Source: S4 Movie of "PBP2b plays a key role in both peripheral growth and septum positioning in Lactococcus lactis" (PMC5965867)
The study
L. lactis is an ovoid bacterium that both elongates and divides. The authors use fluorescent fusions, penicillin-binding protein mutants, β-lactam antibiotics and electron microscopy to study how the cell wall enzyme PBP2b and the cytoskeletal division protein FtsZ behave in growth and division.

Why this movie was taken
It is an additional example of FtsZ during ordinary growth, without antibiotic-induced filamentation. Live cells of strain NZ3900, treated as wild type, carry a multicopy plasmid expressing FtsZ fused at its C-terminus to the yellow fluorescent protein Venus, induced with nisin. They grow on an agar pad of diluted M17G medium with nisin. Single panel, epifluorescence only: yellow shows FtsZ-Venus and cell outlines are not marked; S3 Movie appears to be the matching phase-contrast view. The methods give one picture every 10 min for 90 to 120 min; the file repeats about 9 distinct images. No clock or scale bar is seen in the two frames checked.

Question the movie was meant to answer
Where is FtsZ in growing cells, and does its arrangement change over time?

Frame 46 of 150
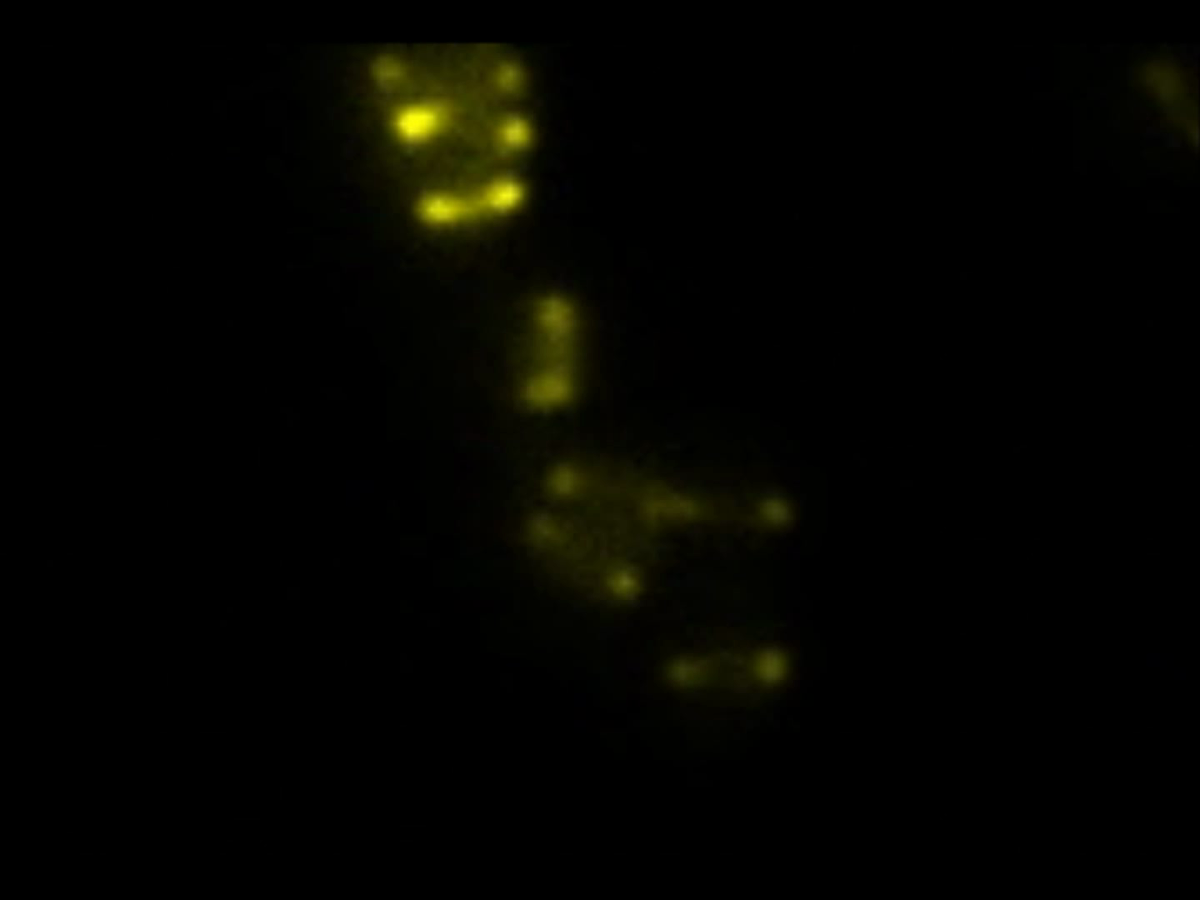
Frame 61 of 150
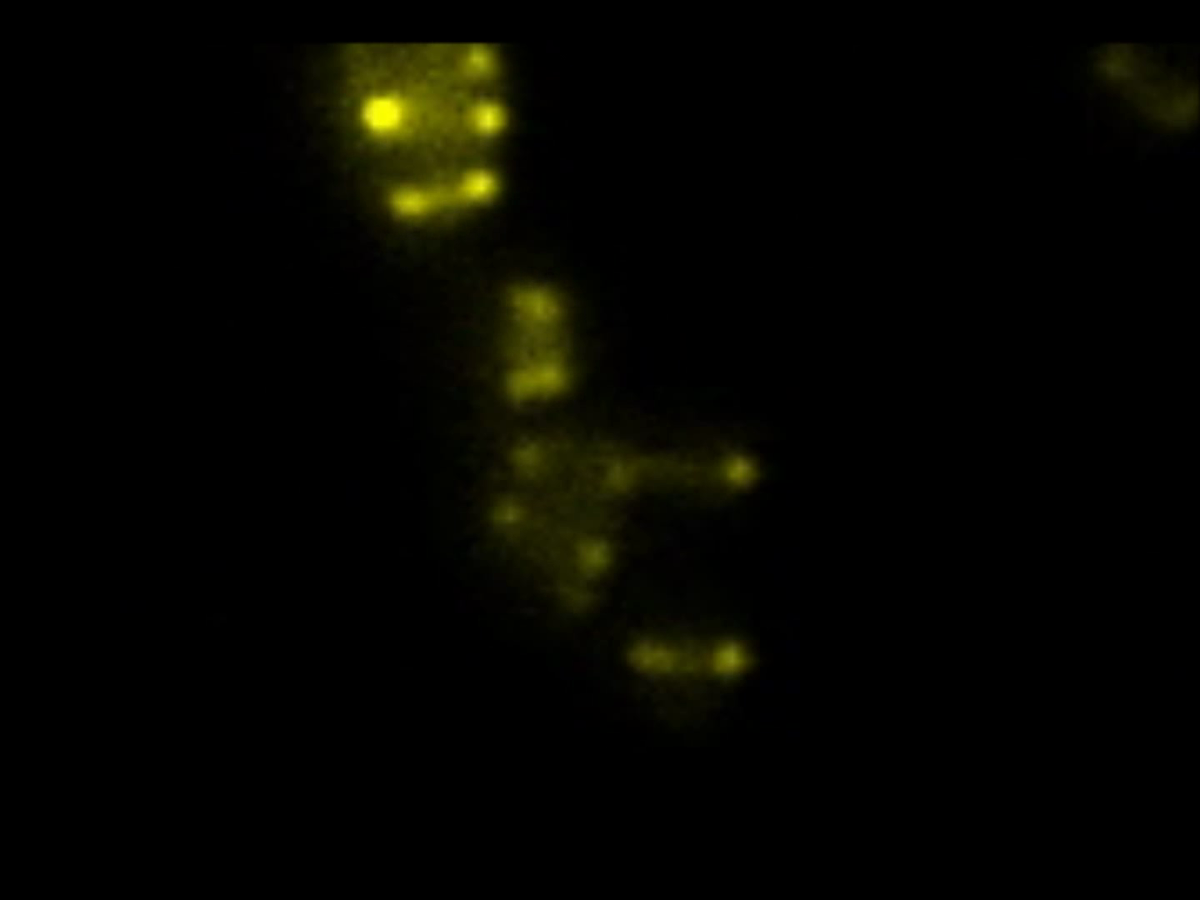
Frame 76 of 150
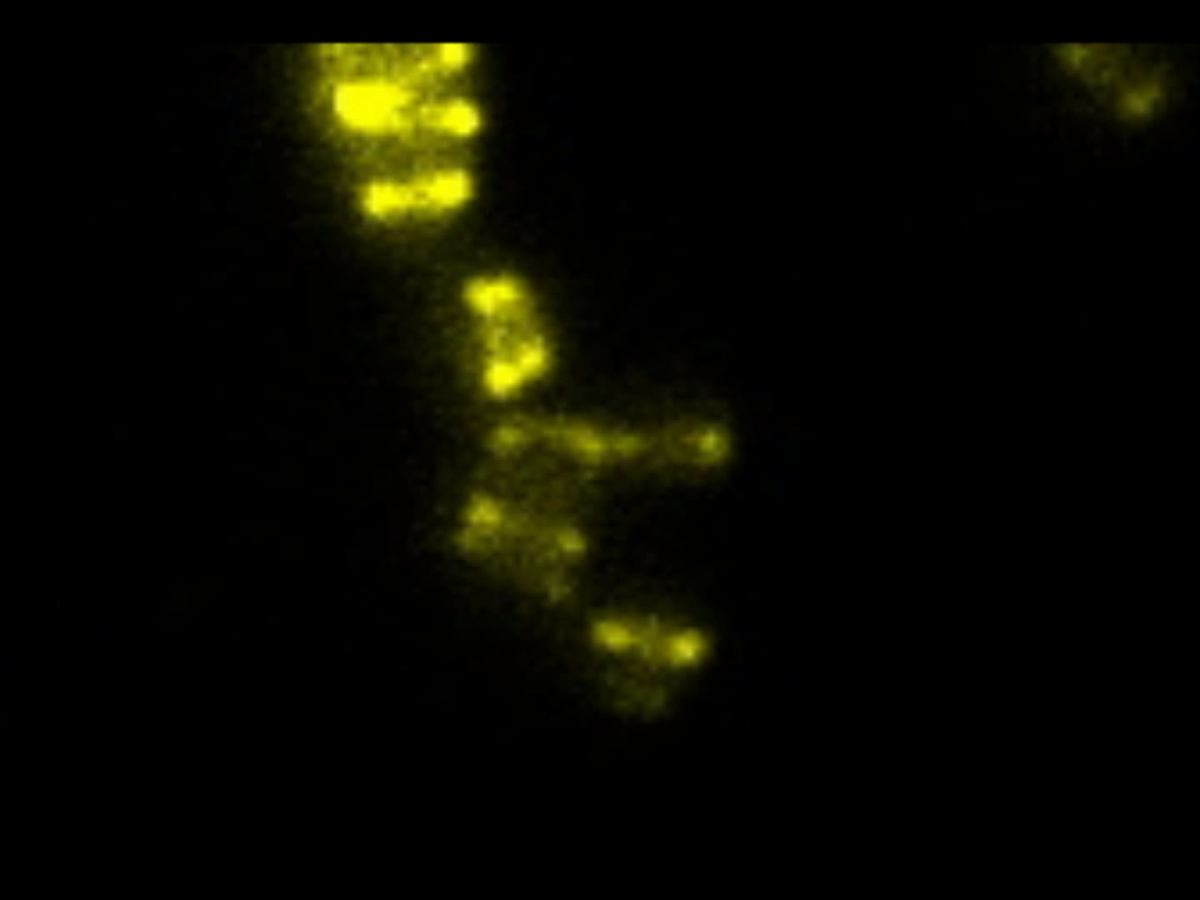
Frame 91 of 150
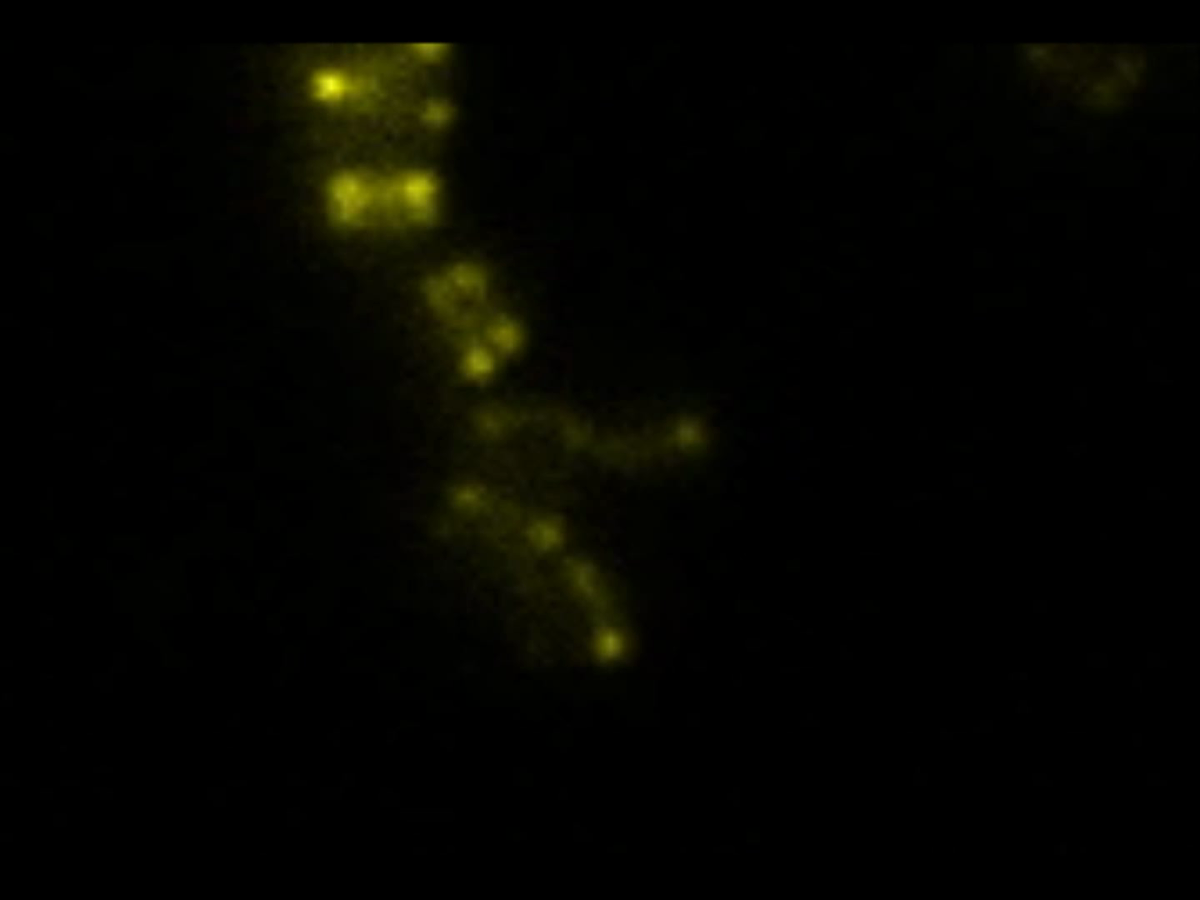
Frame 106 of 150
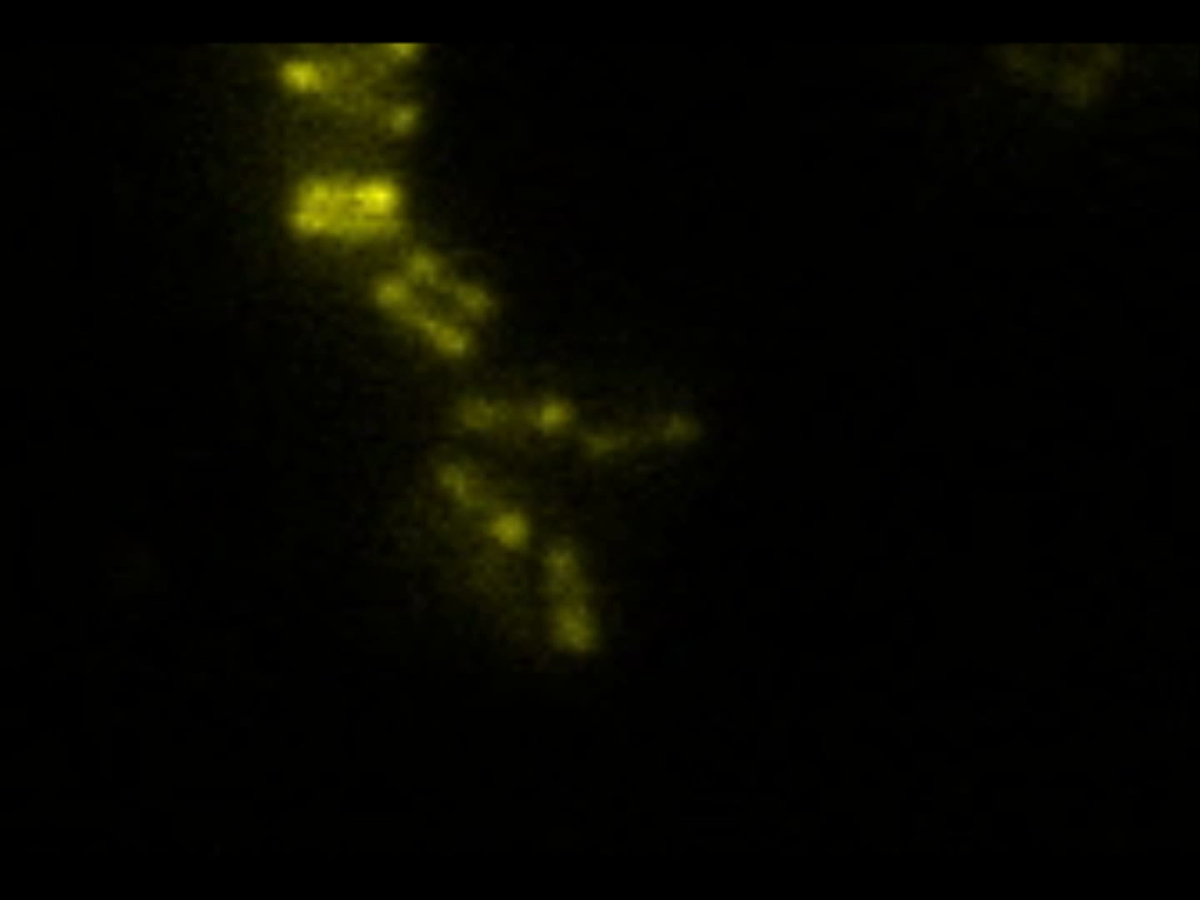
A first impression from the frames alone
A full-width FtsZ ring separates into two full-width rings with no visible ring left between them. Seen: the single bar broadens (frames 46-61), its ends become double (76-91), and two parallel bars resolve (106) and keep separating to frame 136. Neither clearly shortens. The lower group and tilted cell instead show a middle ring that narrows between flanking assemblies. Established: nascent rings move outward from the septum in S. pneumoniae. Inference: either FtsZ leaves midcell completely before septation is visible, or one of the two bars is the old ring and the other a one-sided product, as the upper group's pair suggests at frame 136. The two readings predict different division positions: between the bars or at one bar.

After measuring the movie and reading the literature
One division ring becomes two before cell pinches
In one growing Lactococcus cell the single FtsZ ring at mid-cell becomes two parallel rings that drift apart before the cell clearly pinches, a double-ring stage the source paper already describes, and the movie ends too early to show where this cell divides.

Where this cell would divide cannot be tested: the movie ends before division. The splitting of one FtsZ ring into two is real in the 1 of 1 cell examined, but it is a stage the source paper already reports.

Lactococcus lactis elongates before it pinches. S4 is ten still images. Its phase-contrast partner shows the cell lengthening from 157 to 246 px with no waist by eye, although from frame 113 midcell is slightly lighter than its quarters, which could be the first hint of septation. The single bar broadens and resolves into two bars, 24, 32, 41, 45 and 56 px apart from frame 83 to 143.

No middle ring is detected at frames 98-128; at 143 it is 0-28% of a lateral ring, depending on the fit. Sensitivity is limited: synthetic middle rings of 30% were partly recovered in the full strip with two templates, but nearly lost in the centre strip at 128 and with a third template. A small constricting ring could be hidden. A neighbouring constricting cell does show three peaks. Whether the bars shorten could not be measured, because they run into neighbouring rings.

The reader offered two readings, and I cannot choose firmly. The bars lie almost symmetrically, -27 and +29 px from midcell, which favours a symmetric split; but alignment is good only to about 5-10 px, and the starting ring was 12-19 px off centre. Precedent favours one bar being the old ring: in two of three profiled cells the authors label the strong peaks as one daughter ring and the median ring, with the other daughter ring a shoulder. Here a weak outer component appears on one side at 98 and 113, yet it fades instead of growing.

In S2, 2 of 2 founder cells show two peaks 44-57 px apart at frame 98 with almost no middle component, and both go on to divide; both are already constricting at that time. Two peaks therefore do not show that the median ring is gone. The paper scores doublets or V-shapes in 42 cells and says rings appear to split; Fig 1B and S3 Fig show it. Fig 2B snapshots show one ring, then three bands, against a general two-ring route. In S. pneumoniae, nascent rings leave a septal ring that persists.

What remains is one wide doublet of unknown outcome, from a multicopy fusion. I put complete loss of the midcell ring before septation at 8%. A single-copy fusion followed at one-minute steps through division would decide it.

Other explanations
Within the explanation above two readings remain; neither is established.
(A) One bar is the old median ring, the other a daughter ring, with the second daughter ring weak. Moderately favoured by precedent, about 50%. For: S3 Fig cells #1 and #2 label the two strong peaks D1 and M with D2 a shoulder; in the S2 left cell an added outer ring fits at 0.16-0.36 and improves the fit at 68 and 83, though a neighbour's ring may contribute; in the S4 cell a weak outer component on one side is 0.17 at 98 and 0.09 at 113. Against: that component fades to 0.05 and 0.00 at 128 and 143, when a daughter ring should grow; the S2 right cell shows almost none (0.00-0.13); and the S4 bars are near-symmetric about midcell.
(B) FtsZ leaves midcell as two lateral rings. About 10%. For: near-symmetry, no middle component at 98-128. Against: registration error of 5-10 px, a starting ring 12-19 px off centre, poor sensitivity to a small middle ring, no division filmed.
The remaining share of the 80% (about 20%) is a plain doublet whose fate is unassigned.
(C) A tilted or V-shaped ring: possible at 68-98, unlikely at 113-143. About 10%.
(D) Neighbour overlap or multicopy fusion effect: bars run end to end with neighbours' rings at 143. About 10%; it does not explain 113.

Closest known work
PMC5965867 (source, opened): same strain and fusion, doublet then three rings; it assigns a median ring until constriction ends. PMC6386697 (opened in passages), the nearest other paper: in S. pneumoniae nascent FtsZ rings appear beside the mature septal ring and move outward, giving three parallel rings; same outward movement, but the septal ring stays. It also summarises en-masse streaming in about 7% of S. mutans cells late in division. PMC8687745 was seen only as an abstract opening. Left as new: only the wide, near-symmetric doublet without a detectable middle ring, in 1 cell of unknown outcome.

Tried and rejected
Registration by cell overlap: unstable in S4 (2-19, 55-72 px) and in S2/S1 (dx 23-101 px), so S2 rings could not be placed on their septa. Fits with a free broad haze: degenerate. Bar lengths: truncated or merged with neighbours. Intensity trends: per-image scaling. Literature searches for complete Z-ring splitting without a median ring gave no direct match.

